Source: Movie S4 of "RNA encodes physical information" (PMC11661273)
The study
The authors use an algorithm to swap synonymous codons in the mRNA of the G1 cyclin CLN3, keeping the protein the same while making the RNA's predicted range of folded structures (its "ensemble diversity") narrow (L mutants) or wide (H mutants). CLN3 mRNA forms condensates with the RNA-binding protein Whi3. They test what the redesigned RNAs do in vitro and in living cells of the multinucleate filamentous fungus Ashbya gossypii.

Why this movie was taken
It is one of four live time lapses of strains carrying different CLN3 designs. Here the H2 (high ensemble diversity) version is integrated at the endogenous locus as the only CLN3 copy. The single grey channel is Whi3-tdTomato, excited at 561 nm; brighter means more Whi3. The caption says two hyphae; part of another appears at the lower left. Black circular excluded regions within hyphae are nuclei. One frame every 10 s, clock 00:00 to 04:50 (min:sec). Scale bar 5 µm.

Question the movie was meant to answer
How is Whi3 arranged inside hyphae of this strain, and how does that arrangement behave over several minutes?

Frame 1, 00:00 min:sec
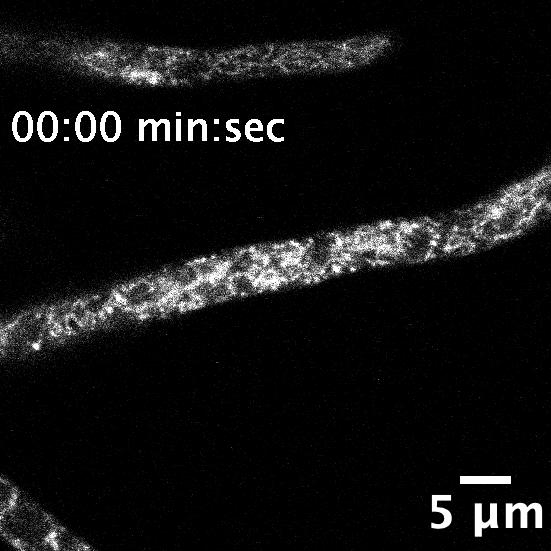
Each Ashbya hypha is a tube in which many nuclei share one cytoplasm yet, as known from earlier work, divide out of step. That autonomy depends partly on Whi3, which binds RNA through its RRM, self-associates through a glutamine-rich region, and gathers CLN3 mRNA into condensates, often near nuclei, so that cyclin production can differ locally. Here the only CLN3 message is H2, which encodes the same cyclin but samples many folds. The test is whether RNA shape alone changes how Whi3 assembles. Whi3-tdTomato reports the protein, so the RNA's position is inferred.

At the start, Whi3 fills the cytoplasm as a dense, irregular mesh of strands and merged patches rather than mostly well-separated droplets. A few compact puncta stand out, including one near the cell edge in the central hypha. Whi3 is depleted from round regions about 2 µm across, the nuclei, and cytoplasmic Whi3 borders several of them; some smaller gaps could be vacuoles. The upper hypha has a weaker, finer mesh with one enriched patch, though focus may contribute to that difference.

The mesh could be interconnected Whi3–RNA assemblies, or Whi3 spread along the ER, where Whi3 condensates have been found in Ashbya. A single frame cannot distinguish them, or show whether the mesh is stable.

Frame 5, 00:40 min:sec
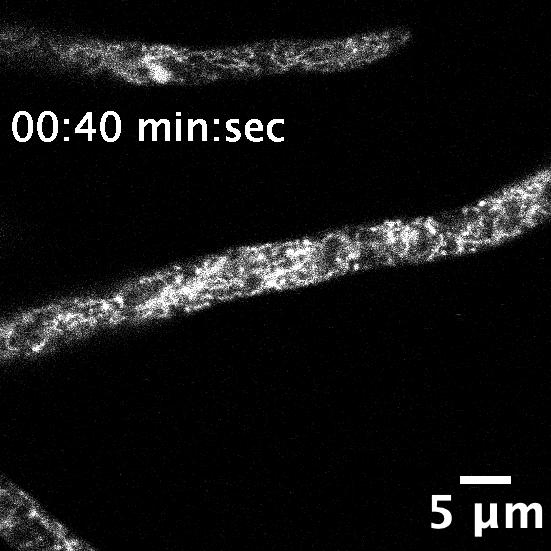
The upper hypha is growing at its apex while its Whi3 network remodels. Its tip advances steadily by roughly 2 µm in 40 s, as the central hypha's outline holds still. That suggests real extension rather than drift, at a speed plausible for fast-growing Ashbya, where secretory vesicles feed the apex. Its enriched Whi3 patch shifts about 1.5 µm tipward, mostly late in the interval, and changes from a flat deposit along the cell edge to an upright mass, so it is deformable or made of several smaller parts.

In the central hypha, Whi3 remains a dense mesh, but individual strands rearrange within 10 s. One Whi3-poor nucleus moves about 1 µm, with the mesh still surrounding it; cytoplasmic flow or microtubule motors could drive this. The edge punctum stays in place, then appears less compact, as part of a short arc beside a Whi3-poor region.

The network thus persists while its local connections change, which fits either remodelling ER or a deformable Whi3–RNA network.

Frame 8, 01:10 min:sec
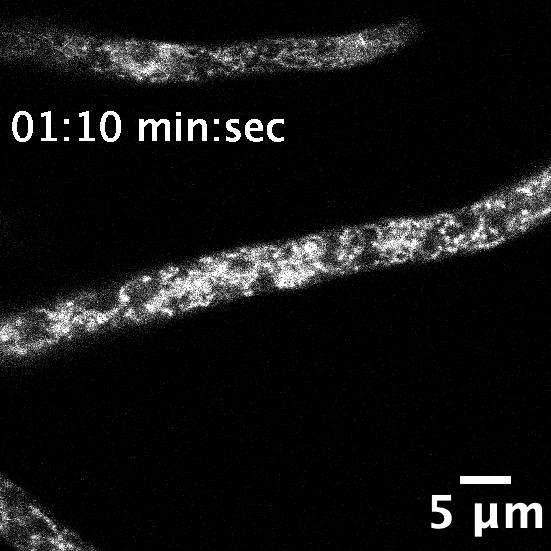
Whi3 is being redistributed locally around nuclei in the central hypha while the wider mesh persists. A compact Whi3 punctum at one end of a Whi3-poor nucleus has held its place within about 0.6 µm since 00:00; at 00:50 it sits on a small Whi3 loop, and by 01:10 it is part of a curved, beaded rim around that end of the nucleus. Whi3–RNA assemblies may be gathering on the nuclear envelope or the ER continuous with it, but a slight nuclear shift could also bring an existing rim into focus. Farther along, Whi3 draws a thin, nearly closed ring at 00:50–01:00 that is gone by 01:10. The Whi3-poor space that had moved earlier shifts about another 1 µm, toward the cell edge, and becomes sharper and darker; it could be a nucleus or a vacuole.

In the upper hypha, the compact Whi3 patch is lost within 10 s, leaving a broad, weaker enrichment that persists. It may have spread apart or left the focal plane, so this is not clear evidence of dissolution. The apex gains roughly another 0.7 µm, so growth continues. Whi3's large-scale enrichment thus outlasts most of its strands and rims, although a single punctum can last as long.

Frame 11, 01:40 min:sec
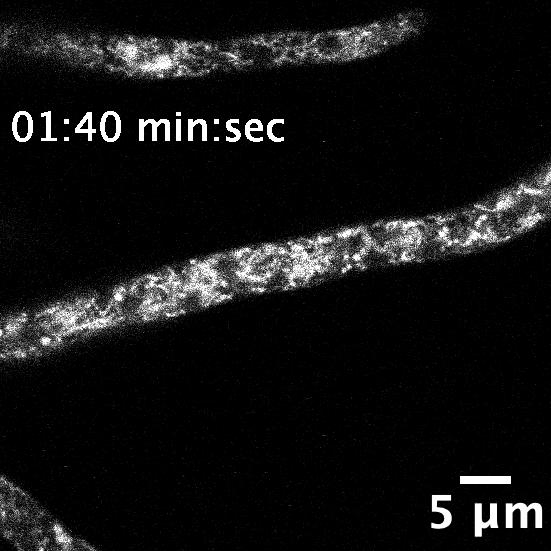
Whi3's fine organisation turns over within tens of seconds, while the hyphae keep their broad mesh and Whi3-rich zones. In the upper hypha, the persistent enrichment first cups a Whi3-poor region, possibly a nucleus, then a dense patch reappears along the cell edge by 01:40. That recovery favours rearrangement or movement through the focal plane over wholesale dissolution earlier. The tip moves about 1.3 µm, but the hypha also shifts about 0.6 µm sideways, so growth is probably nearer 1 µm and is less certain here.

In the central hypha, the beaded rim breaks up within 10–20 s, so Whi3's gathering there was transient or only briefly in focus; the punctum that formed part of it stays in place. The Whi3-poor space at the cell edge largely fills in. Farther forward (the way the upper hypha grows; the central hypha's own tip is out of view), several compact puncta border a Whi3-poor, probable nucleus, and at least one seems to persist for 20 s, so discrete assemblies coexist with the mesh.

By 01:40 Whi3 also marks elongated strands along the hyphal axis. They fit Whi3 associated with ER tubules, but an ER marker would be needed to distinguish that from stretched Whi3–RNA assemblies.

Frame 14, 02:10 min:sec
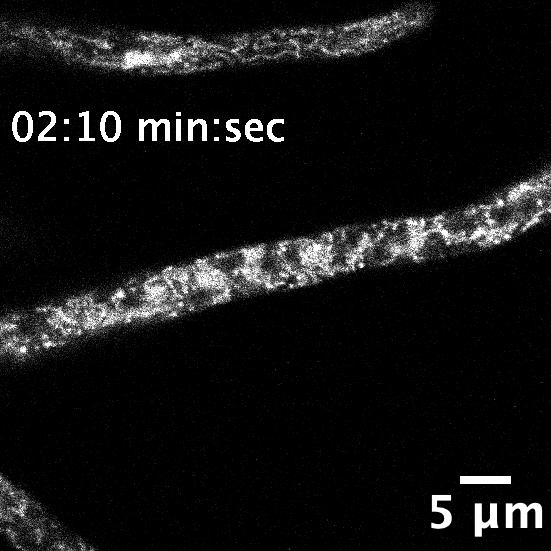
Whi3 in the central hypha becomes somewhat more coarsely partitioned. By 02:10 broad Whi3-rich masses alternate with Whi3-poor spaces, where a more even mesh lay at 01:50. The change builds over successive frames, so it is more than flicker. Moving nuclei or vacuoles could displace Whi3-bearing cytoplasm, or Whi3 assemblies could be merging, though shifts in depth may contribute. Farther forward, Whi3 forms a beaded arch around a Whi3-poor space, probably a nucleus. The compact punctum first seen at 00:00 beside a probable nucleus is still within about 0.6 µm of its starting place after 130 s, so some assemblies, perhaps tethered, far outlast the surrounding strands.

The upper hypha's tip moves about another 1 µm. Its Whi3 patch persists while changing from a broad mass to a flatter deposit, reinforcing the earlier reading of a deformable assembly or cluster.

In the lower hypha, a Whi3-rich patch moves about 2 µm along the cell axis within 20 s, then leaves view, consistent with cytoplasmic flow or motor-driven transport. None of these movements separates ER-bound Whi3 from a free Whi3–RNA network.

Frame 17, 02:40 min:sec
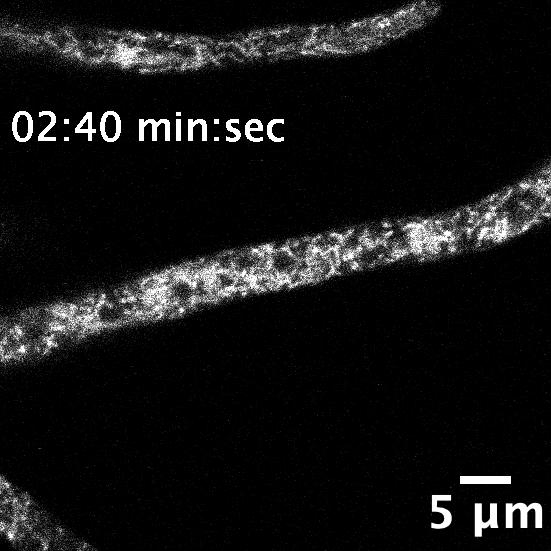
Whi3 in the central hypha relaxes from coarse partitioning back to an even mesh. Much of the change occurs by 02:20, and by 02:40 its strands run between small, round Whi3-poor spaces. Such quick reversal weakens my earlier suggestion that Whi3 assemblies were merging; local displacement or changes in depth explain it better.

One Whi3-poor space about 2 µm across, probably a nucleus, stays recognisable and drifts roughly 1.3 µm forward, while two others behind it move about 1.5 µm the opposite way. Uniform bulk flow cannot produce both; microtubule motors are known to move Ashbya nuclei in both directions. Whi3 reshapes around them without losing its continuity.

Farther forward, Whi3's beaded arch gives way to a broad mass, perhaps as a nucleus left the focal plane. The punctum that had held beside a nucleus since 00:00 shifts about 0.5 µm at 02:20 and no longer stands out by 02:40, whereas two compact puncta at the opposite cell edge stay close to their places, so discrete assemblies differ in how long they remain in view.

The upper hypha's flat Whi3 patch becomes a smaller, more compact mass near its rear end. Its tip advances about another 1 µm, so growth continues as the apex reaches the edge of view.

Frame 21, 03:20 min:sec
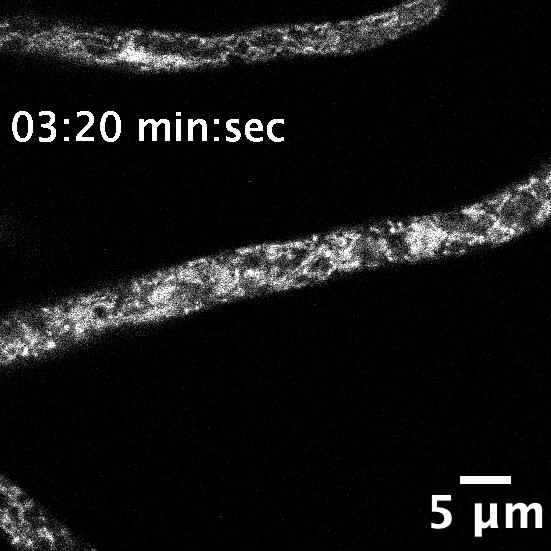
Whi3 in the central hypha keeps its mostly even mesh, with only a slight return of partitioning around 03:00, while rims and spaces change locally. By 03:20 Whi3 outlines a Whi3-poor space about 2 µm across as a nearly complete ring, and farther forward it borders larger spaces. Most are probably nuclei passing through the focal plane, though vacuoles are possible. Such rims fit Whi3 on the nuclear envelope or perinuclear ER, or assemblies crowded around the nucleus.

The broad Whi3 mass forward of these spaces stays in nearly the same place while its texture changes, so a Whi3-rich zone outlasts its component strands. Behind them, one probable nucleus holds position until 03:00, then blurs, more likely through a depth change than Whi3 entry. At the cell edge, one compact punctum stays within about 0.2 µm throughout.

In the upper hypha, the compact Whi3 patch spreads tipward within 20 s into a deposit about 6 µm long along the cell edge, again showing reversible deformation. In the last several micrometres behind the tip, Whi3 is smoother than in the mesh farther back, perhaps because nuclei and ER are scarcer near the growing apex, though the tip may also lie slightly out of focus. The apex now crosses the edge of view, so its extension cannot be followed.

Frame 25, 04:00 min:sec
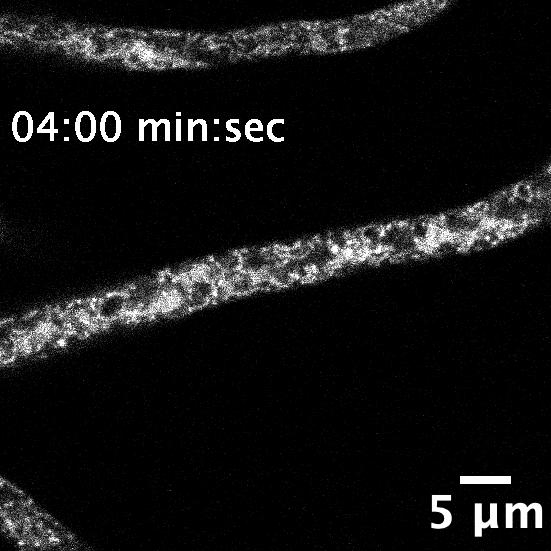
Whi3 around one probable nucleus in the central hypha becomes more sharply excluded as that nucleus drifts about 1.2 µm forward over 40 s. The Whi3-poor space darkens to nearly 2 µm across, which fits a nucleus moving into the focal plane as motors or flow carry it. A compact punctum at the cell edge moves about 1 µm the same way by 03:40 and then holds, so part of this motion could be shared cytoplasmic flow. Ahead of the nucleus, a second Whi3-lined space stands out only at 04:00, whereas the near-complete ring seen at 03:20 is gone by 03:30, replaced by strands several micrometres long that themselves break up by 03:50. Rims around single spaces are therefore brief in view, so they are weak evidence for stable perinuclear Whi3 coats; the strands fit ER tubules or stretched Whi3–RNA assemblies.

The broad Whi3 mass farther forward outlasts them: it softens at 03:40, re-forms, then merges into a band along the cell edge, its centre creeping about 1 µm forward. A bright punctum behind it holds position from 03:50 to 04:00, so compact assemblies still coexist with the mesh.

In the upper hypha, the Whi3 deposit thickens and becomes more irregular by 03:40, then its densest part shrinks by more than half by 04:00, though it stays in the same region. The apex is out of view.

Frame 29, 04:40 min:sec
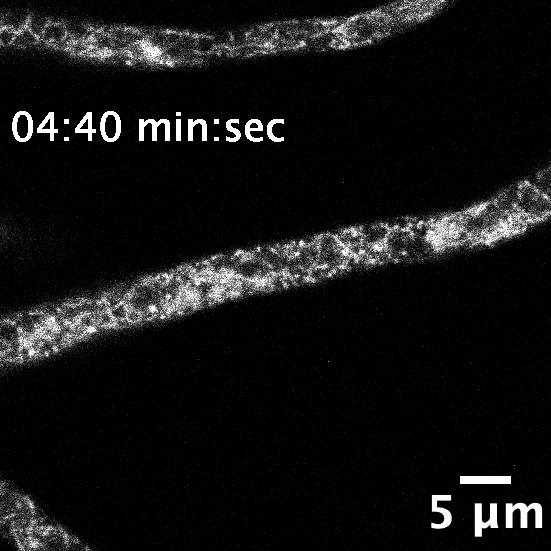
Compact Whi3 assemblies now move independently of their surroundings. In the central hypha, the punctum near the cell edge holds still until 04:10, then travels about 3.3 µm forward by 04:40, covering about 0.6, 1.1 and 1.6 µm in successive 10 s steps. A second bright punctum, seen from 04:20 on the same side, moves about 0.9 µm the same way, while a probable nucleus nearby shifts by only about 0.5 µm. Uniform flow does not explain these different speeds; streaming along one side of the hypha or motor-linked transport could, so the tethering I suggested earlier is not general. That nucleus narrows and blurs, probably leaving focus.

Forward of it, Whi3 merges into a broad mass extending past where the Whi3-lined space of 04:00 had been, a space already lost by 04:20. The more distant Whi3 band divides into several pieces by 04:20, then merges from 04:30 with a sharp rear boundary; the zone itself never disappears, so it is being rearranged in place within 20 s.

In the upper hypha, Whi3's elongated deposit compacts by 04:20, then shrinks. By 04:40 Whi3 lines round spaces rearward, probably nuclei or vacuoles, which still fits either ER-bound Whi3 or a crowded Whi3–RNA network.

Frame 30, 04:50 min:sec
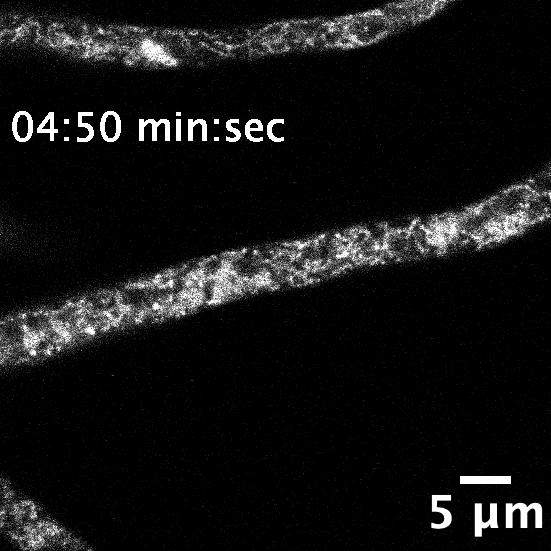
Whi3 in the central hypha keeps rearranging as its fastest compact assembly pauses. The punctum that had run forward stays within about 0.2 µm, while the second one on the same side creeps about 0.3 µm; stop-and-go movement fits intermittent motor transport or fluctuating local flow. Farther forward, a narrow Whi3-poor cleft opens in the broad mass within 10 s. The more distant band again splits into two Whi3-rich zones, and Whi3 lines an elongated space there, possibly a nucleus or vacuole.

In the upper hypha, the dense part of Whi3's patch becomes brighter and larger, so the shrinkage noted at 04:40 was not progressive loss. The rearward rings vanish, while a thin, wavy strand appears tipward of the patch, resembling an ER tubule.

Over nearly five minutes, Whi3 in this H2 strain thus forms a persistent, rapidly remodelling mesh with longer-lived enriched zones and a few discrete puncta. Attributing this to RNA structure requires the other strains; distinguishing ER from an RNA network requires ER and CLN3 mRNA markers.

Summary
In Ashbya's shared cytoplasm, Whi3 binds and assembles with CLN3 mRNA, which is known to help neighbouring nuclei keep separate cell-cycle timing (PMC13537349). In this H2 strain, Whi3 forms a dense cytoplasmic mesh from 00:00, excluded from round spaces, many probably nuclei, with a few compact puncta and enriched zones.

The mesh persists to 04:50 while its strands turn over within 10–20 s. In the central hypha it becomes most coarsely partitioned at 02:10 and evens out by 02:40, probably through moving organelles, flow and changes in depth. Rims around Whi3-poor spaces appear and vanish (01:10, 03:20, 04:00). Some features last far longer: one punctum stays beside a nucleus from 00:00 to about 02:30, and one Whi3-rich zone persists from 02:10 to 04:50 while drifting about 2.5 µm. Another punctum travels about 3.3 µm between 04:10 and 04:40, then pauses.

The upper hypha extends roughly 5 µm by 02:40, allowing for its sideways shift, so it is alive and growing. Its Whi3-rich patch repeatedly spreads and compacts, and is bright at 04:50. No nuclear division could be identified.

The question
The movie answers this largely at the descriptive level. Whi3 is arranged mainly as a continuous, irregular mesh around Whi3-poor spaces, with enriched zones and few discrete puncta. The frames at 00:00, 01:10, 02:40, 04:00 and 04:50 all show this. Over minutes the overall organisation persists while strands, rims and patches rearrange.

The companion movies give the contrast. In the L1 and L2 strains Whi3 gathers in bright, discrete, often rounded bodies against dim cytoplasm, whereas the H1 strain shows a mesh like this one. So the mesh goes with high ensemble diversity in the four strains filmed, although brightness cannot be compared between movies and each strain is represented by one field.

The movie does not show what the mesh is made of: an RNA–protein network, ER-bound Whi3 or both. CLN3 mRNA is not labelled, and a single focal plane can mimic assembly or loss.

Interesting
1. The upper hypha's Whi3-rich zone stays within a few micrometres of its starting place, about 25 µm behind the tip at 00:00 and 31 µm at 02:40. It may be anchored to an organelle or cortical site rather than following the apex. Confidence is moderate. Volumetric imaging with ER, septin and nuclear markers would test this.

2. A compact punctum pauses, runs about 3.3 µm (04:10–04:40) and pauses again while a nearby nucleus barely moves; a second punctum on the same side moves more slowly the same way. Between 02:10 and 02:40, probable nuclei also move in opposite directions. This could be motor transport or local streaming. Confidence in the motion is moderate, in its cause low. Faster imaging, with microtubule or actin disruption, would help.

3. Whi3 marks elongated or wavy strands at 01:40, 03:30 and 04:50. They could be ER tubules carrying Whi3, or stretched RNA assemblies. Confidence in the strands is moderate, in their identity low. Two-colour ER imaging, CLN3 smFISH and an RNA-binding-deficient Whi3 would separate these.

